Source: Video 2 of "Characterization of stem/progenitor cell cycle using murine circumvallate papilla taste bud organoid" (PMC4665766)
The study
The authors culture tissue from the mouse circumvallate papilla (a taste-bud-bearing structure of the tongue) in Matrigel to make three-dimensional "taste bud organoids", and use live imaging to study their development, cell proliferation and cell cycle.

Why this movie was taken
It is part of the basic description of the culture, covering days 9–12; a companion movie covers days 2–5. The organoid comes from a yellow cameleon (YC 3.0) transgenic mouse. YFP fluorescence (shown green) is used here to make the organoid visible; it is not presented as a marker of cell type or cell cycle. The medium contains Wnt- and R-spondin-conditioned media, EGF and Noggin. Single panel: confocal z-stacks (20x objective) taken every 30 min and rendered in 3D with Imaris; the box and grid lines belong to the rendering. The printed clock (h:min:s) runs from 0:00:00 to 63:30:00, counted from the start of imaging. Scale bar 50 µm.

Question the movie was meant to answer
What happens to the size and shape of a taste bud organoid over this later period of culture?

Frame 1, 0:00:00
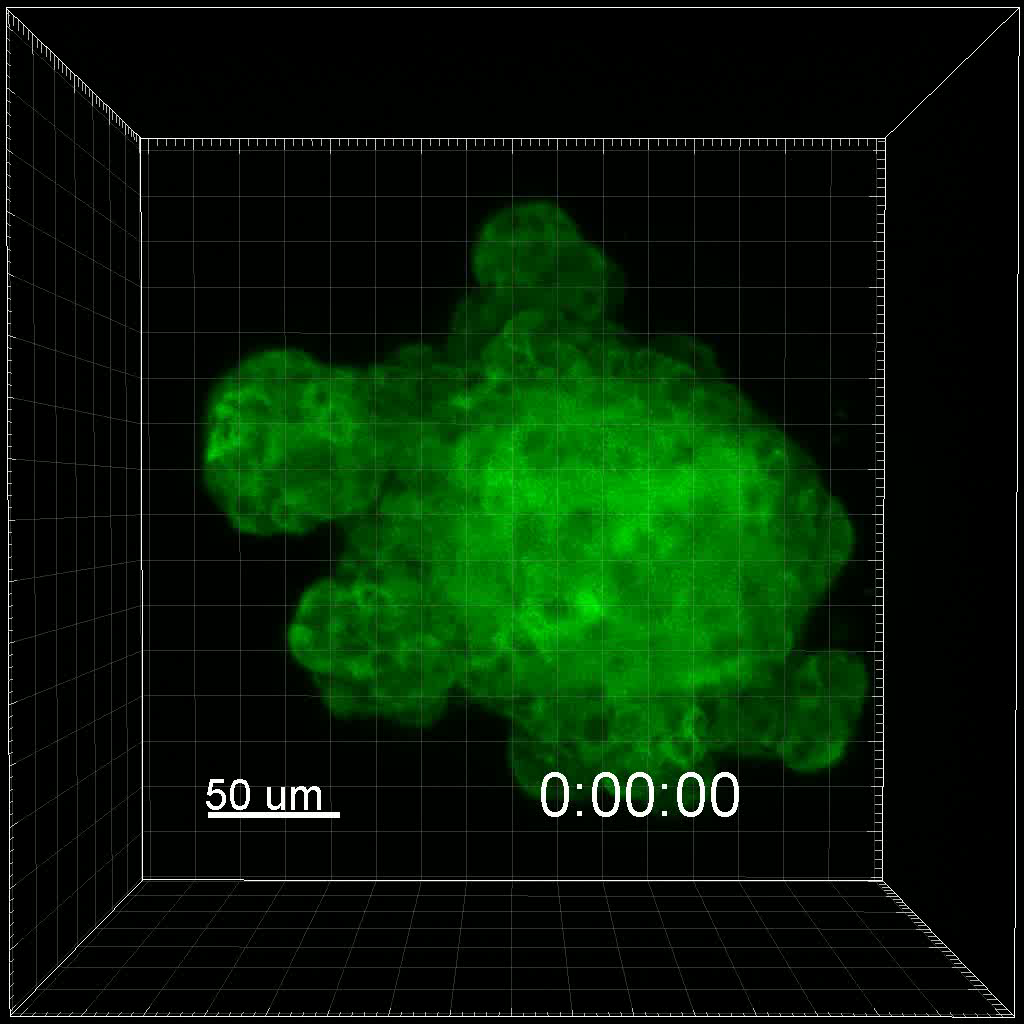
This organoid is a mass of epithelium grown from mouse circumvallate papilla, a tissue where, in the tongue, progenitors at the base of the epithelium continually replace short-lived taste cells and the surrounding keratinocytes. In culture, Wnt and R-spondin are expected to sustain progenitor self-renewal, EGF to drive division, and Noggin to block BMP signals. In other taste organoid cultures, more Noggin yielded more taste cells (PMC5479815), so the medium need not hold every cell undifferentiated. Matrigel stands in for basement membrane, giving the outer cells something to adhere to and push against. The movie asks how size and shape change from about day 9, when such a structure may keep growing, remodel or stall.

The organoid is already large and multicellular, roughly 250 µm across, and it is not a simple sphere: a broad central body carries several rounded lobes, the most prominent about 70 µm wide and joined by a slightly narrower neck. Growth has therefore probably been uneven around the surface before filming, though fusion of neighbouring small organoids could give the same outline. Cameleon YFP fills the cells and leaves small round dark spots, probably nuclei, so the lobes are cellular rather than fluid-filled blisters. The brighter core most likely reflects thicker tissue; YFP does not tell us which cells are progenitors or which are dividing.

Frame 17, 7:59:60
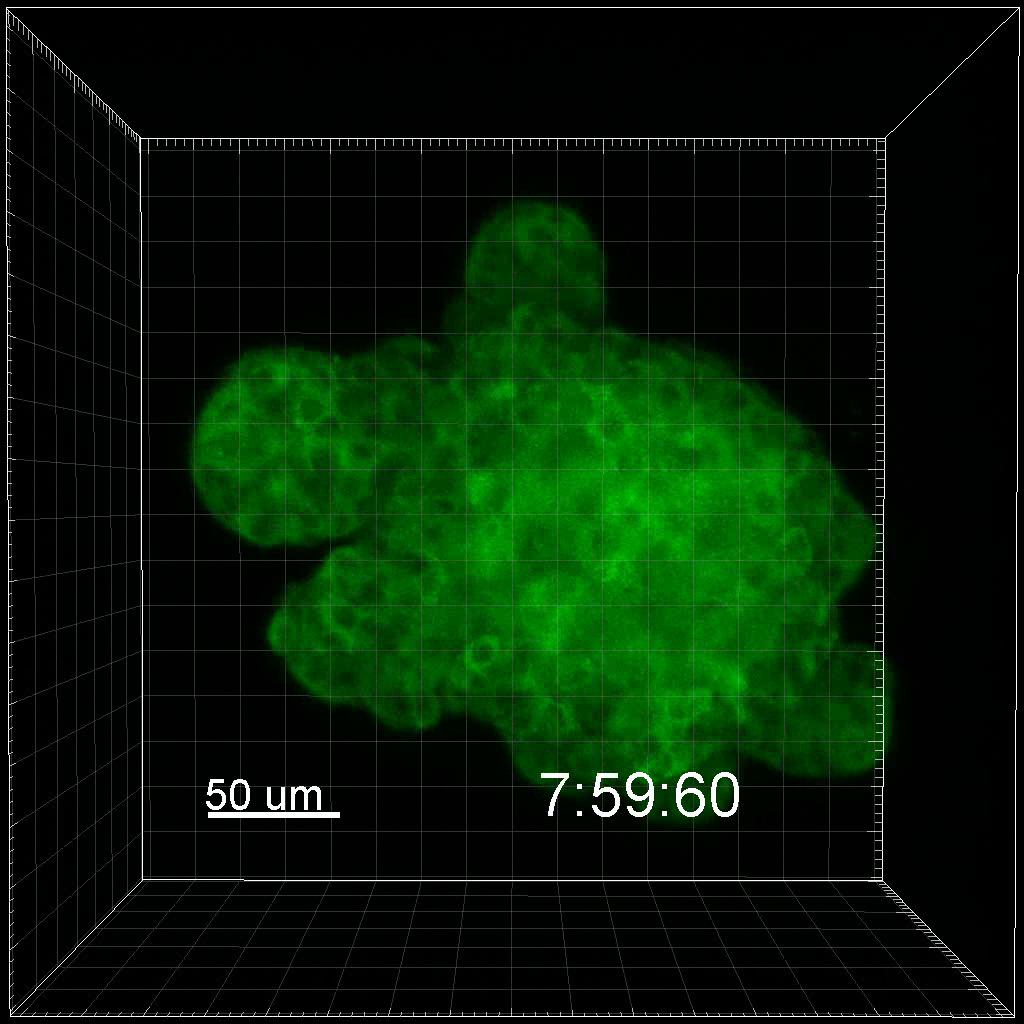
The organoid is still growing at this stage, and it expands outward on both flanks: its widest span rises from about 250 to 265 µm in eight hours, gradually rather than in a burst. The likely driver is progenitor division under Wnt, R-spondin and EGF together with cell enlargement, although no individual division can be followed here. Fluid swelling is a weaker explanation, because the lobes stay packed with cells outlined by cytoplasmic YFP around dark, probable nuclei, and no cavity opens.

Growth also reshapes the lobes. The large side lobe becomes fuller and rounder, and its lower neighbour pushes out until the cleft between them nearly closes. The small lobe opposite them spreads and broadens where it joins the body. The uppermost lobe, at first a knob with a shoulder, becomes one smooth dome, probably as cell–cell adhesion and cortical tension round it up. Cell patterns within the mass shift between frames, so cells are probably rearranging as it expands.

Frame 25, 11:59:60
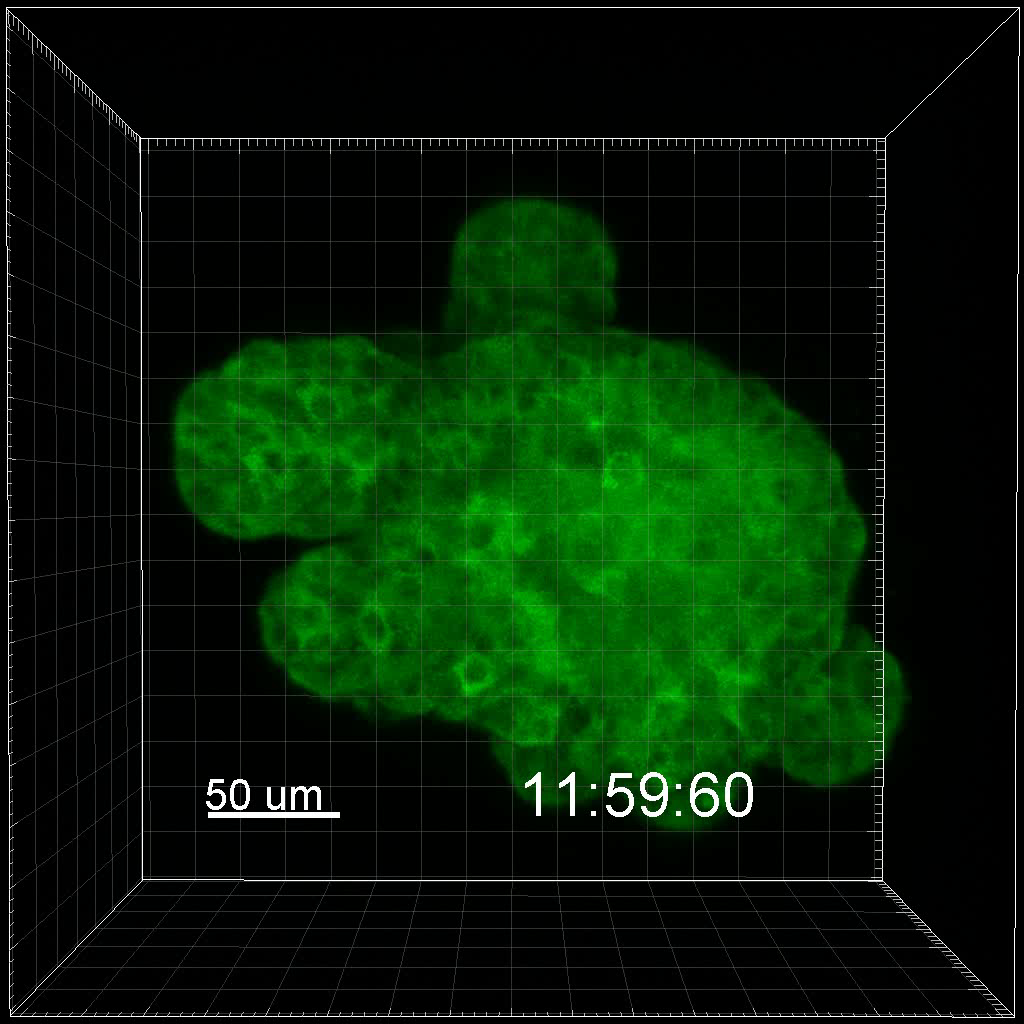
The organoid keeps enlarging, and most of the visible gain is now in its lobes: the widest span rises from about 265 to 278 µm in four hours, while the uppermost lobe broadens from about 53 to 63 µm. The large side lobe lengthens and thickens at its base, changing from a ball on a neck into a blunt finger. This fits continued proliferation and cell enlargement, with cells perhaps also moving in from the body. The cleft beside it stays open, so the two neighbouring lobes are not fusing here.

The surface is also smoothing. The lower side lobe loses its pointed tip and marginal bumps, and a corner on the opposite flank rounds off and draws slightly inward, probably under cortical tension and cell–cell adhesion.

One cell near the lower margin keeps a bright YFP ring around its dark centre throughout. That persistence argues against brief mitotic rounding, but YFP cannot establish its identity.

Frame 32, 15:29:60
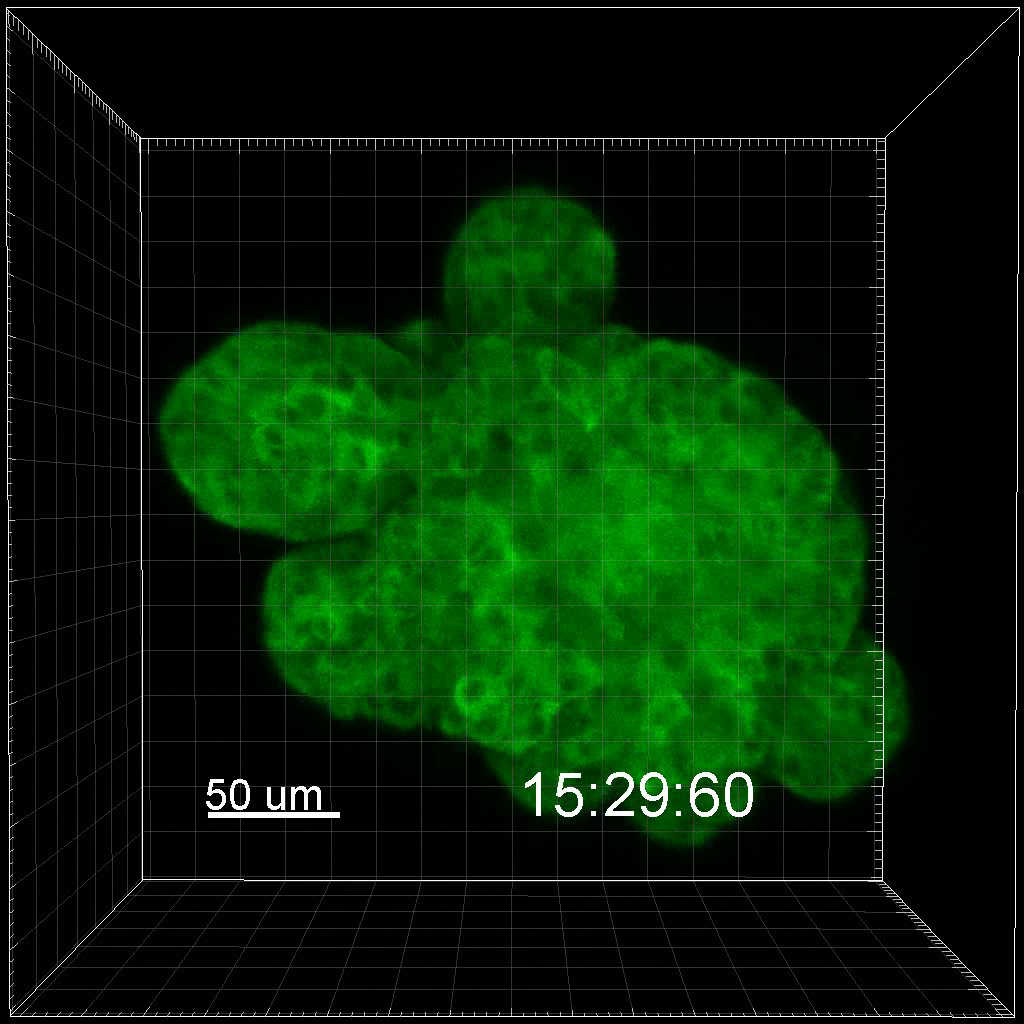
The organoid continues to enlarge, now pushing outward on several sides: its widest span rises from about 279 to 286 µm, and the lobes along its lower margin extend roughly 6 µm into the Matrigel. Such slow, distributed expansion still fits proliferation and cell enlargement under the Wnt, R-spondin and EGF conditions. The large side lobe thickens from about 76 to 82 µm and rounds up, so its earlier blunt-finger shape was temporary. Its lower neighbour blunts without advancing, and although the lobes press closer, a boundary between them remains.

The body's far flank fills out its slight hollow, a sign that growth and surface tension can even out the contour while the lobes persist. At the underside of the lower side lobe, a cell-sized bump protrudes for about an hour, then settles nearly flush. This could be a cell rounding for division or a brief shape change; no daughters are resolved. The bright-ringed cell, if correctly followed, moves outward about 9 µm, consistent with displacement by growth.

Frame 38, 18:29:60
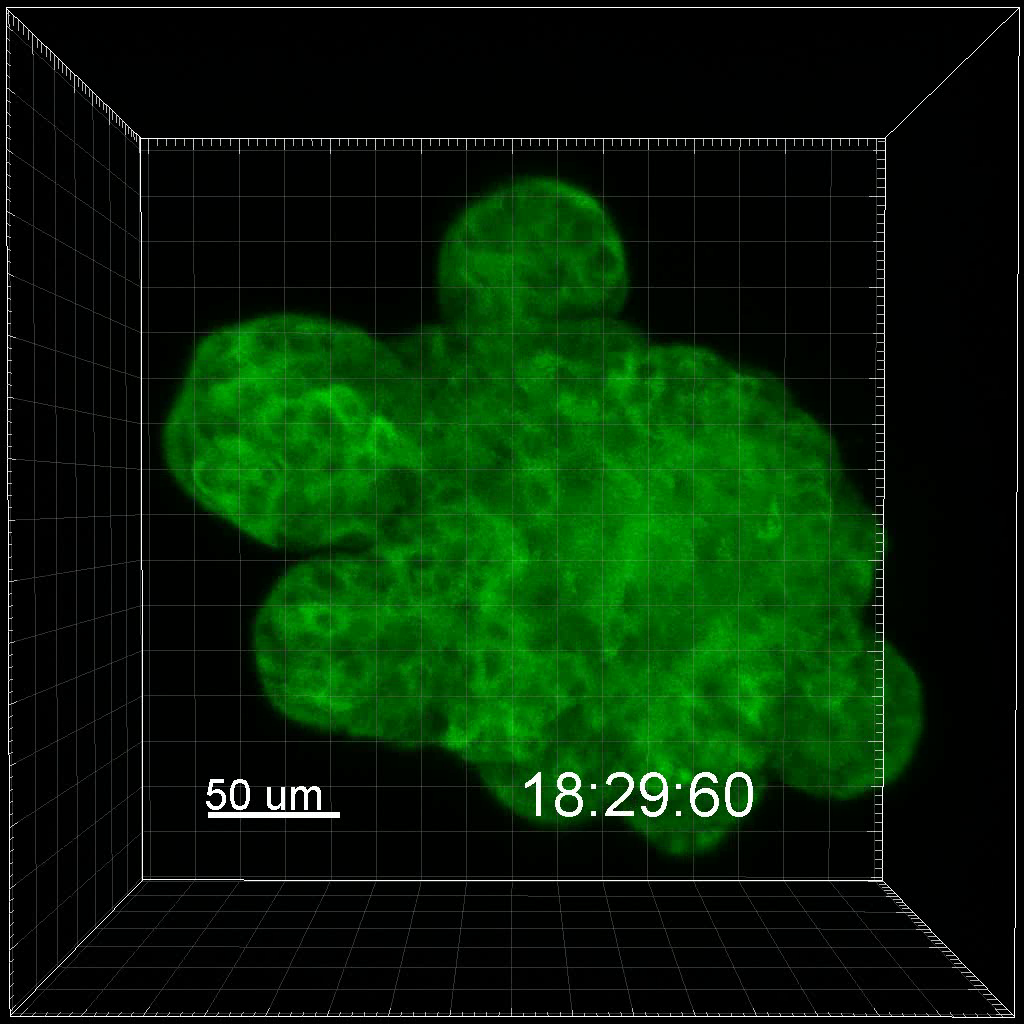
The organoid now expands at its fastest rate so far and on several sides: its projected outline gains about 6% in three hours, as the widest span rises about 4 µm to 289 µm and the overall height rises about 8 µm to 258 µm. Its prominent lobes grow mainly in girth. The uppermost lobe broadens from about 66 to 72 µm and the large side lobe thickens from about 83 to 90 µm. The large lobe's tip does not advance, so added cell volume is probably swelling it sideways rather than lengthening it. Cell outlines within this lobe change pattern from one half-hour to the next, and it still shows no cavity, which fits division, enlargement and rearrangement, though cells moving in depth would also alter the pattern.

The lower side lobe advances about 4 µm, passing through a tapered shape before blunting again. Its boundary with the thickening lobe shifts away from that lobe but stays distinct, so crowding probably displaces the neighbour without fusion.

The long-lived bright-ringed cell loses its clear ring near the lower margin, leaving an irregular bright patch. It may have changed shape, turned, divided or begun to die; neither daughters nor extrusion can be resolved.

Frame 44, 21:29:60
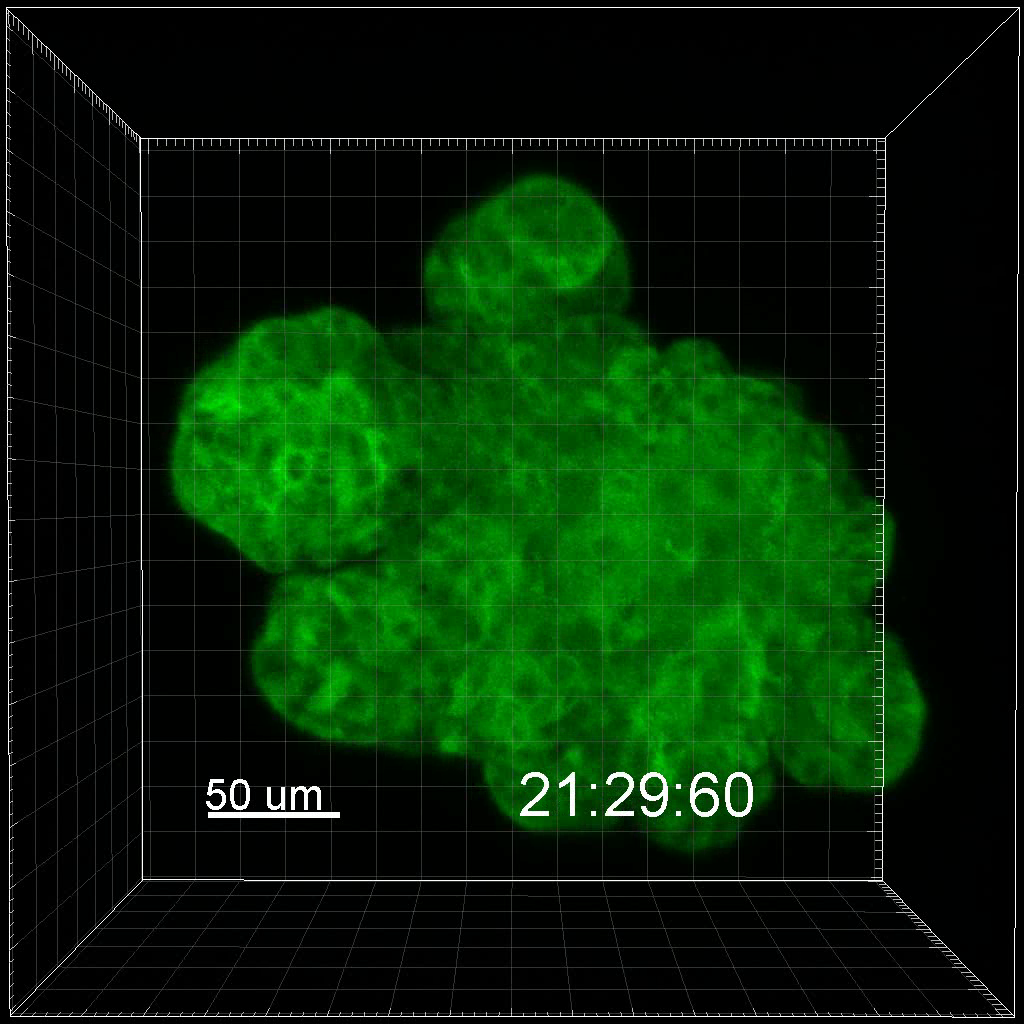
The organoid stops gaining overall width over these three hours, holding near 289 µm, while its lobes keep filling out. The large side lobe thickens from about 90 to 101 µm as its tip draws back about 3 µm, becoming rounder. Continued cell addition and enlargement, with tension rounding the lobe, would explain this, though the lobe turning in depth could also contribute. It bulges against its lower neighbour, whose facing margin is displaced about 6 µm; the dark cleft between them persists, so they still have not fused.

The earlier smoothing is now partly reversing. A knob about 23 µm wide rises from the body's upper flank, and the large lobe's margin becomes scalloped, probably because small groups of cells are bulging locally. The uppermost lobe widens to about 79 µm and resolves into a rounded dome beside a lower shoulder, with a bright YFP band curving along the dome's edge. This may be a new sub-lobe, a fold or two overlapping domains.

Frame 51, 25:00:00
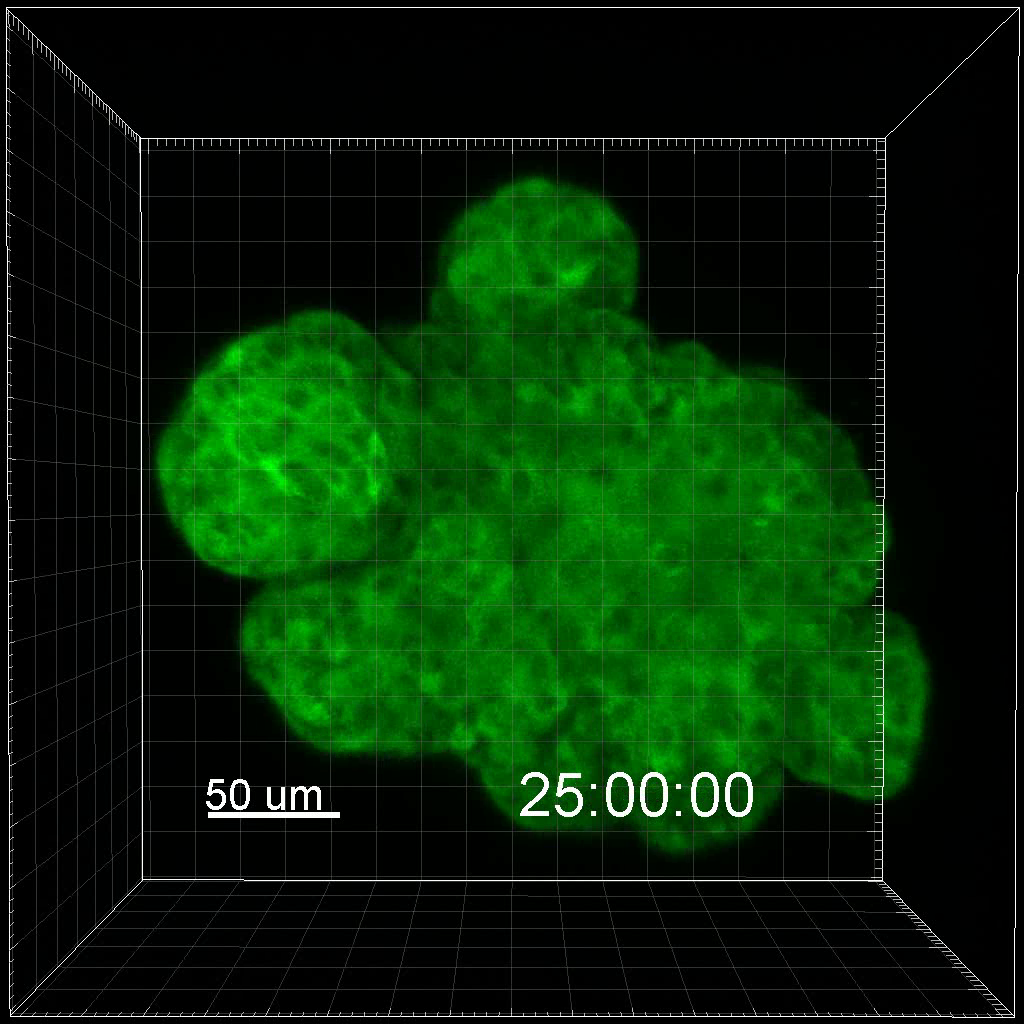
The organoid resumes slow widening, its widest span rising from about 289 to 295 µm. Most of the gain comes from the large side lobe, whose tip advances about 5 µm while its thickness holds near 102 µm. Its scalloped margin evens into a smooth curve, so the local bulges were temporary, probably because cortical tension and adhesion spread the added cell volume around the surface. The lower side lobe also extends about 4–5 µm, yet the cleft between them persists.

The large lobe's YFP brightens by about a tenth while the body's core dims slightly, and the lobe's rounded edge now stands out in front of the body. Opposite changes argue against simple bleaching; the lobe is probably thickening along, or swinging into, the line of view, so some of its rounding may be a change of angle.

Inside the large lobe, a ring-shaped YFP profile breaks up after about 22:30, and bright, angular streaks appear beside elongated dark profiles. Cells there are probably changing shape or packing, perhaps under crowding, though movement in depth could also do this.

The uppermost lobe's dome and shoulder merge into one broad dome and its curved band disappears, so overlapping domains or a transient fold now seem likelier than a lasting sub-lobe. The upper-flank knob becomes less distinct as neighbouring tissue fills out.

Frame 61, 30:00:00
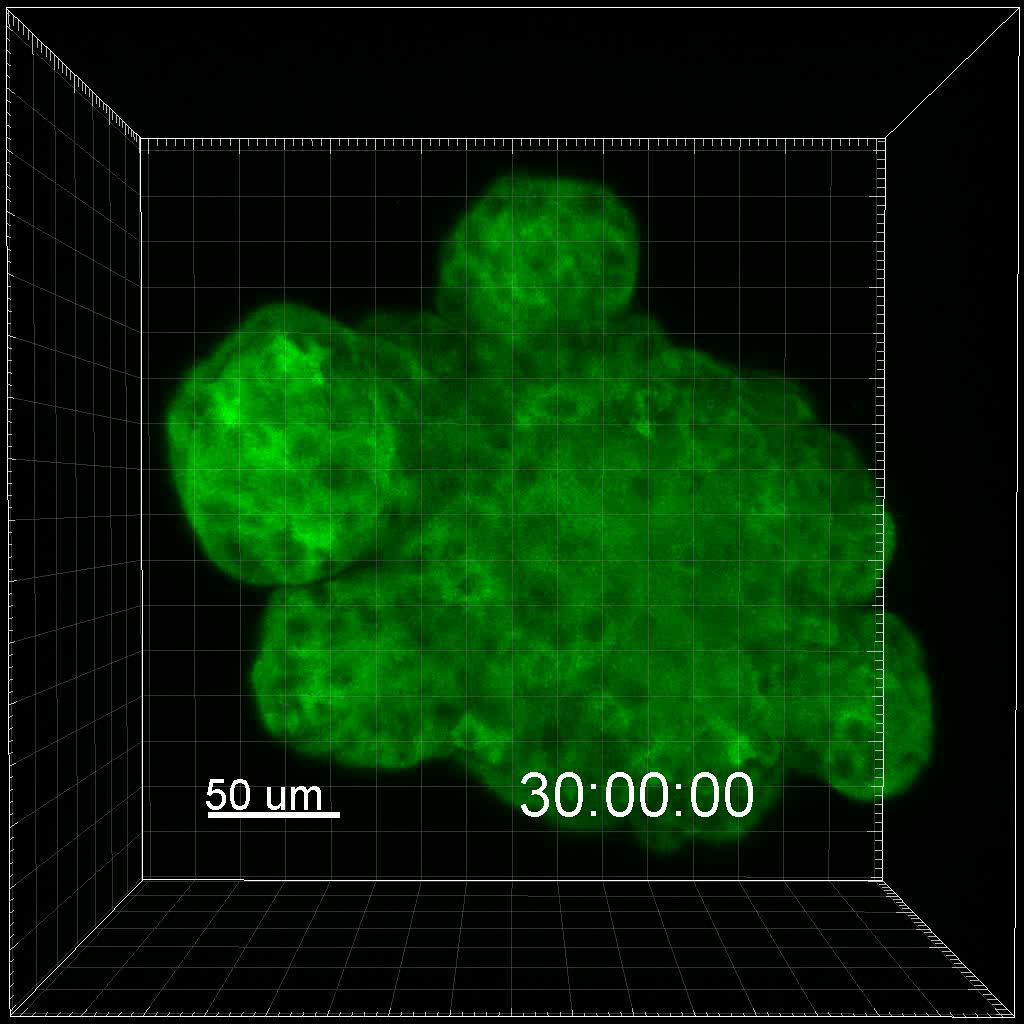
The organoid reaches its greatest projected size and stops expanding: its outline gains only about 1% in five hours, and its width touches about 296 µm near 28:30 before slipping to 292 µm. Its two side lobes change shape instead. The large lobe thickens from about 102 to 108 µm as its tip draws back about 4 µm. Its lower neighbour also retreats about 4 µm at a flattening tip, while its underside bulges outward about 5 µm. Crowding and cortical tension probably redistribute the tissue, though lobe rotation could contribute. The lobes now press closely but keep their cleft, and the uppermost lobe barely widens.

Inside the large lobe, the angular YFP streaks give way to bright patches nearer its upper and lower edges, so cells keep repacking or shifting in depth. At its junction with the body, a round, ringed, cell-sized profile shows clearly at 26:00 and 26:30, then becomes indistinct. Mitotic rounding is possible, but no daughters are resolved.

A bright ring around a dark centre is again visible near the lower margin. If this is the long-lived cell, its earlier ring loss more likely reflected turning or reshaping than death.

